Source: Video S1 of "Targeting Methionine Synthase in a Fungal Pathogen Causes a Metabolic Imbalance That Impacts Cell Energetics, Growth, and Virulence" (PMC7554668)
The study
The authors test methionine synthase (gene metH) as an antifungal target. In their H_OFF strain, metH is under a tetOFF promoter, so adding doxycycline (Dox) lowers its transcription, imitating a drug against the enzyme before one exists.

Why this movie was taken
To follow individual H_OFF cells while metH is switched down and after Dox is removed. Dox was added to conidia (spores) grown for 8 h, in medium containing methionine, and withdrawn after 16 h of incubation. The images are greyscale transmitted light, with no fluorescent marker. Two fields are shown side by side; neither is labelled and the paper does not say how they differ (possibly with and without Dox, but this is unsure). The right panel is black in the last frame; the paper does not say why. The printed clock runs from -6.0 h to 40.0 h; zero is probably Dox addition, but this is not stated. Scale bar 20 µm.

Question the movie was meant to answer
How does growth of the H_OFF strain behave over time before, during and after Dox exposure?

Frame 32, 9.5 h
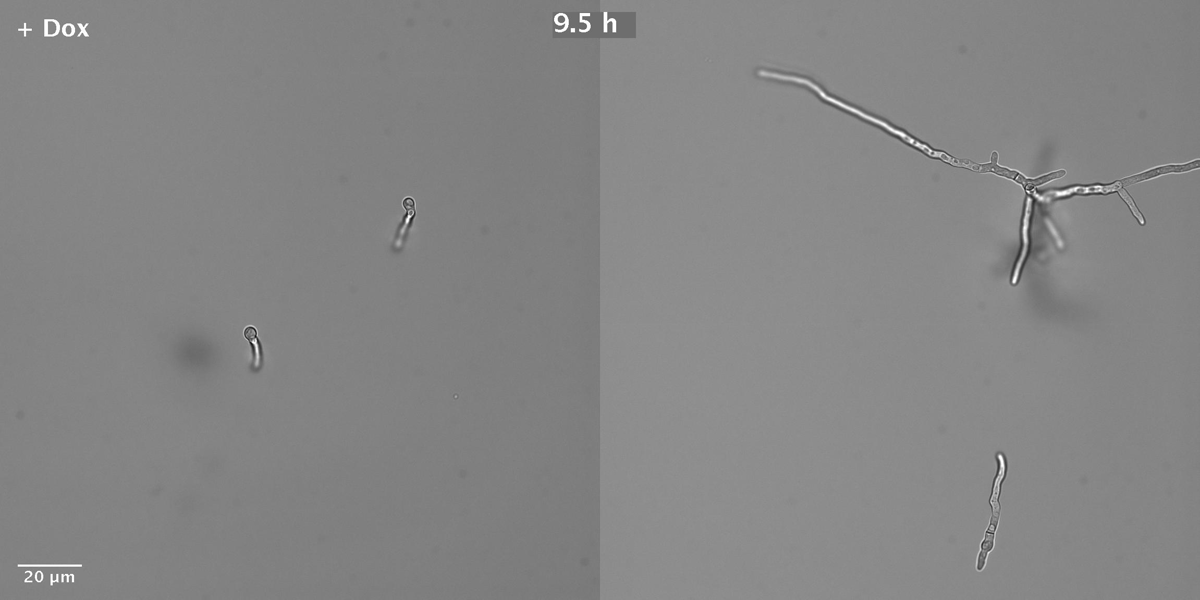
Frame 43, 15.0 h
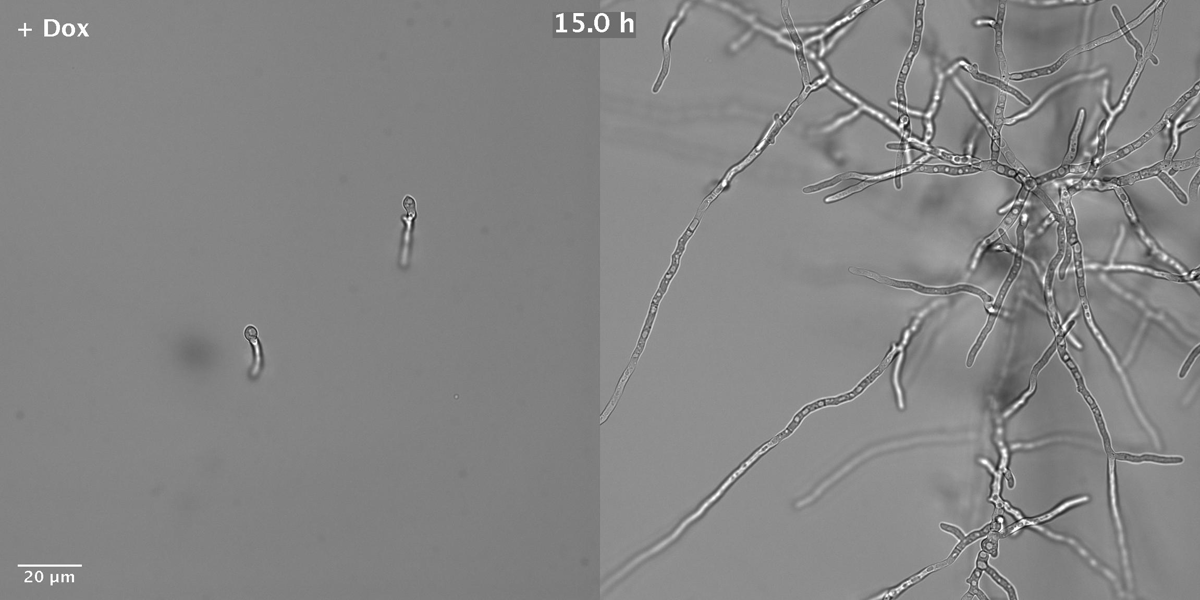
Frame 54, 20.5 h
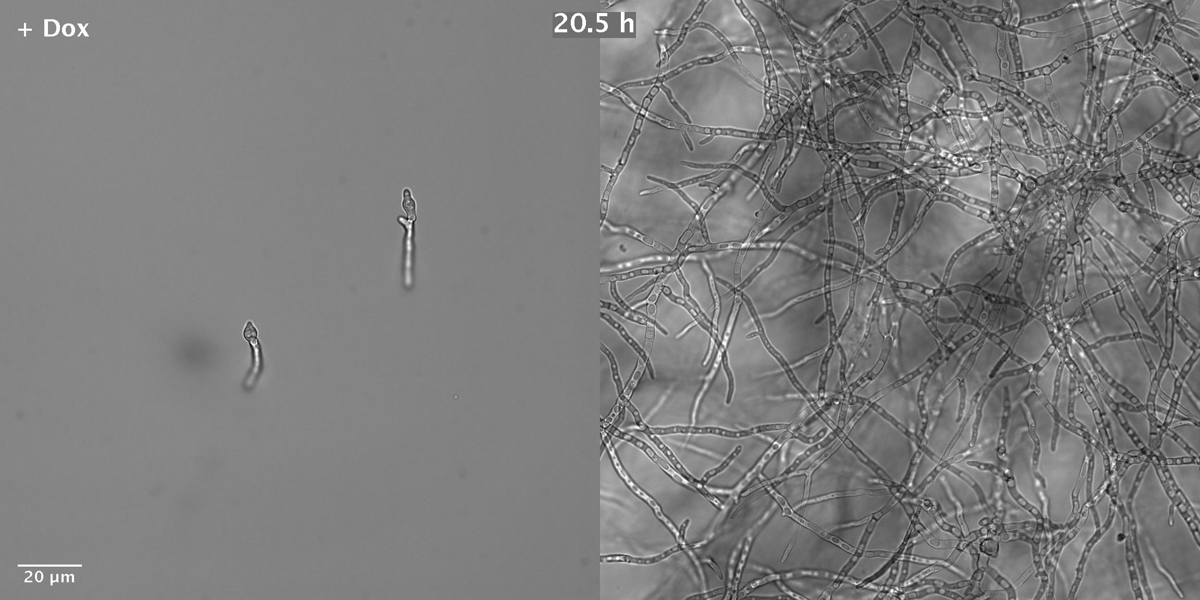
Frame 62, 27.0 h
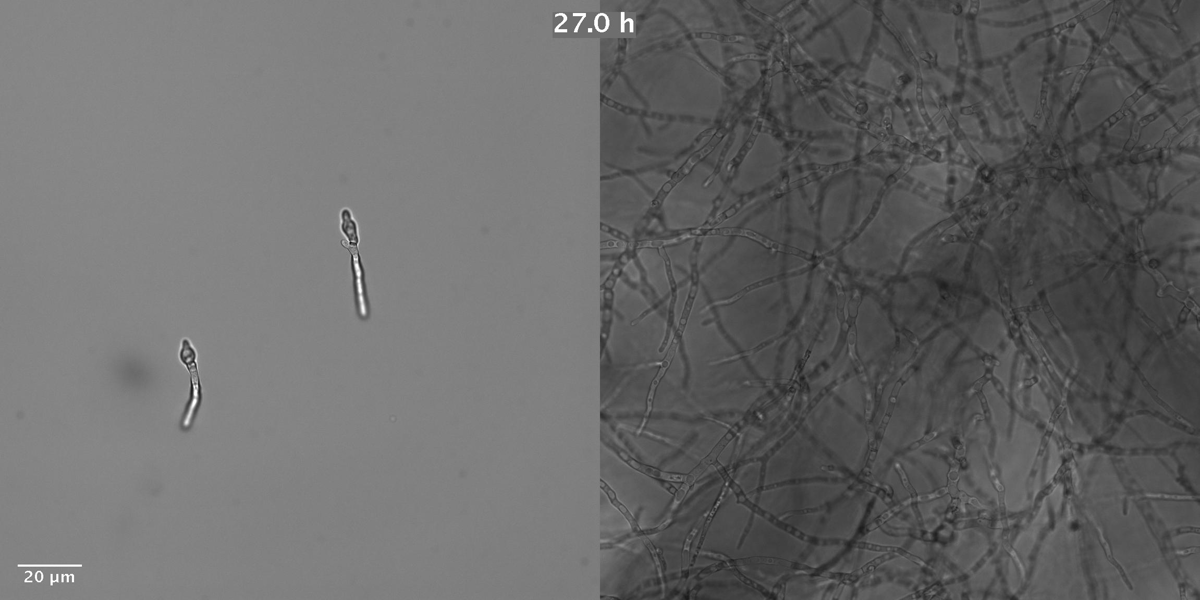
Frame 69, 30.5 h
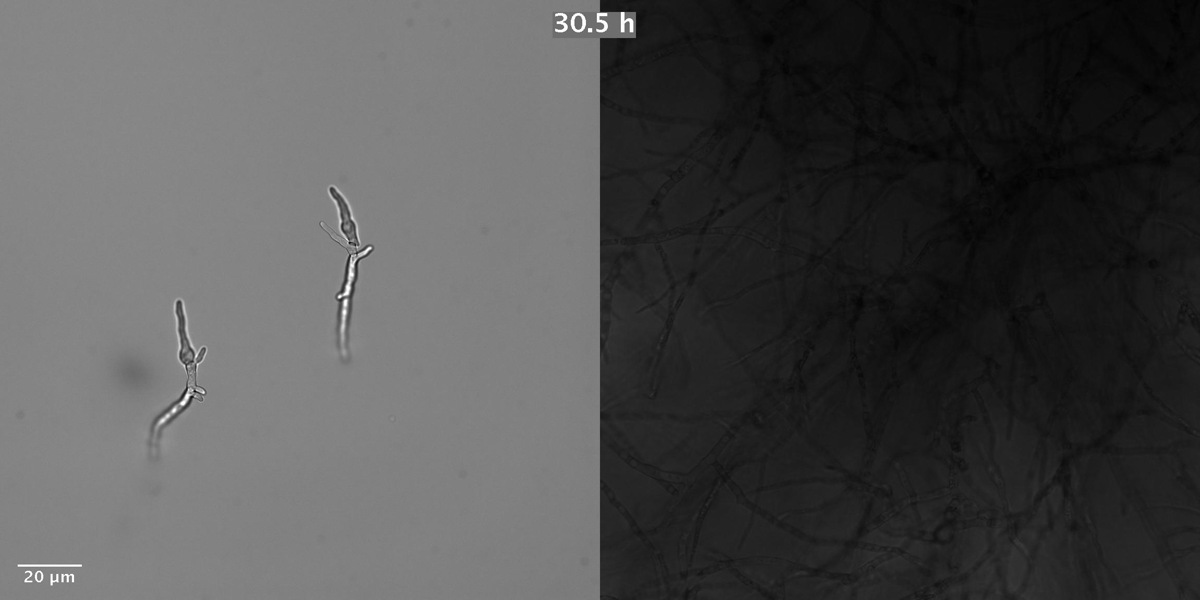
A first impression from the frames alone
Repressed germlings start new growth sites while barely extending, and these sites later become working hyphae. Seen: under Dox, when each germ tube gains only about 0.5–1.5 µm/h, the upper cell raises a neck outgrowth from about 14 h. Both spores bud opposite the germ tube by 16.5–17.5 h. These sites stay as stubs for more than 10 h, then elongate after withdrawal as second germ tubes. Established: A. fumigatus conidia often make a second germ tube, usually after the first has extended well. Inference: choosing a site and sustaining extension may need different amounts of methionine synthase output, so cells could keep a set of poised, unused tips. Ordinary second germ tubes on a slow schedule are the main alternative. The notes describe this; both cells behave alike, but n is 2.

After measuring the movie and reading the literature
Slowed mould seedlings still sprout extra growing tips
Two mould seedlings slowed by turning down a methionine enzyme still made a second growing tip at a tube length within the range of eight unslowed seedlings, although one of the two made a third tip earlier in length than any of the eight.

The test that would decide the first reader's idea, many wild-type cells slowed to the same rate by another means, cannot be run from this paper. The only other growth-limited strain shown, 51A_OFF in Fig S7B, is too sparse to score. What follows rests on two repressed germlings in one field and eight unrepressed ones.

The outgrowths are real in both repressed cells. The upper raises a neck branch at 14.0-14.5 h and a spore bud by about 17 h; the lower buds opposite its germ tube from about 15.5-17.5 h. There was no drift, and the sites later become hyphae.

They are not idle, parked tips. The spore buds advanced 2.5 and 1.6 um between 14 and 21 h under doxycycline. After an unfilmed 3 h gap with a stage shift, the primary tips and buds of both cells almost stopped from 24 to 27 h, then sped up together around 28-29.5 h. New branches appeared by 30-30.5 h alongside them. Nor were the cells at a standstill: extension was 0.4-0.7 um/h before and 0.8-1.7 um/h after the sites formed, though tilting inflates the later figure for the upper cell.

On length the evidence is split. For the second site, 2 of 2 repressed cells (about 16 and 13 um of primary tube) fall inside the range of the 8 controls, about 3-27 um. That range is wide, so this is a weak match. For the third tip, the upper cell goes against a pure length rule: three tips at about 21 um total, while 8 of 8 controls still had two at 30 um or more. Its neck-first order is also unlike the 8 controls. The lower cell, with two tips at about 34 um, is ordinary. Lengths were read by eye to 2-3 um.

The best reading is ordinary second germ tubes and a branch on a slow schedule. A size gate is inferred. What feeds the slow growth is untested: the paper says doxycycline does not fully prevent expression, yet Fig S1A shows transcript near zero by 90 min. A mild excess of tips per length remains possible in one of two cells, and nothing ties it to methionine synthase.

Fig 5C already displays this upper cell with both outgrowths, without comment, and Fig 5D its recovery; Fig S6B shows repressed germlings unquantified. The nearest opened paper, PMC7825634, reports that several germ tubes per spore are normal and nutrition-dependent. What is left as new is small: timing and length in two cells.

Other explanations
1) Extension restrained more than tip initiation, so more tips per length. For: upper cell, 1 of 2, outside all 8 controls for the third tip; Fig S6B +met germlings under Dox at 16 h look short and branched (not quantified). Against: lower cell, 1 of 2, inside the control range; in Fig S6B -met germlings are mostly short single tubes. Even if true, a link to MetH rather than slow growth is untested. About 0.2.
2) Poised, unused tips kept in reserve. For: stubs stay short for 12-14 h. Against: 2 of 2 cells' buds grew under Dox; the stall is shared by primary tips; recovery also makes new branches within about 1-2 h of the speed-up. About 0.06.
3) Partial escape or adaptation at about 13-14 h raises growth and triggers the sites (contributor, not exclusive). For: vertical rate about doubles in 2 of 2. Against: tilt and refocus account for part; no transcript or Dox measure at that time. About 0.3 as a contributor.
4) Focus or drift artefact. Against: structures persist and become hyphae, no drift before frame 56. Under 0.02 for existence; it does compromise length change across frames 55-56.

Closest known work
PMC7825634 (opened), nearest: A. fumigatus conidia normally form one to four germ tubes (MM, 16 h: 4% one, 51% two, 44% three), with fewer in poor media (only single tubes in glucose alone). Same: multiple germ tubes are normal and depend on nutrition. Differs: no metH repression, no tracking of stubs through arrest and recovery. Left as new: only the timing and length of such sites in 2 repressed cells, and the early third tip in 1 of 2.
PMC10449517 (opened): sltA null, slower and fatter germ tubes with hyper-branching; a genetic null, not a reversible block.
PMC3334906 (opened): echinocandin-slowed A. fumigatus recovers quickly on drug removal; cell-wall drug, no site-versus-length analysis.
PMC3596290 (opened): A. nidulans lkhA deletion, more bipolar or multipolar germlings; other species and gene.
PMC7554668 (source, opened): Fig 5C shows the structures without comment.

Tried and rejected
Missing test, cannot be run here: wild type slowed to the same rate by other means, with many cells; Fig S7B (51A_OFF) was checked as a substitute and cannot be scored. Nuclear, septin or vesicle markers and transcript at 13-14 h do not exist for this movie. Noise-scaled mask discarded: contours followed halo and blur. Automatic neck width discarded: it did not isolate the branch. First-draft statements corrected after a check: controls' third tip now given as 8 of 8 with two tips at 30 um or more, and the lower repressed cell's third tip at about 34-41 um rather than 33. 'Idle stubs' rejected by comparing stub and primary tip motion. Literature searches found no direct match; PMC7711769 opened, no matching passage.

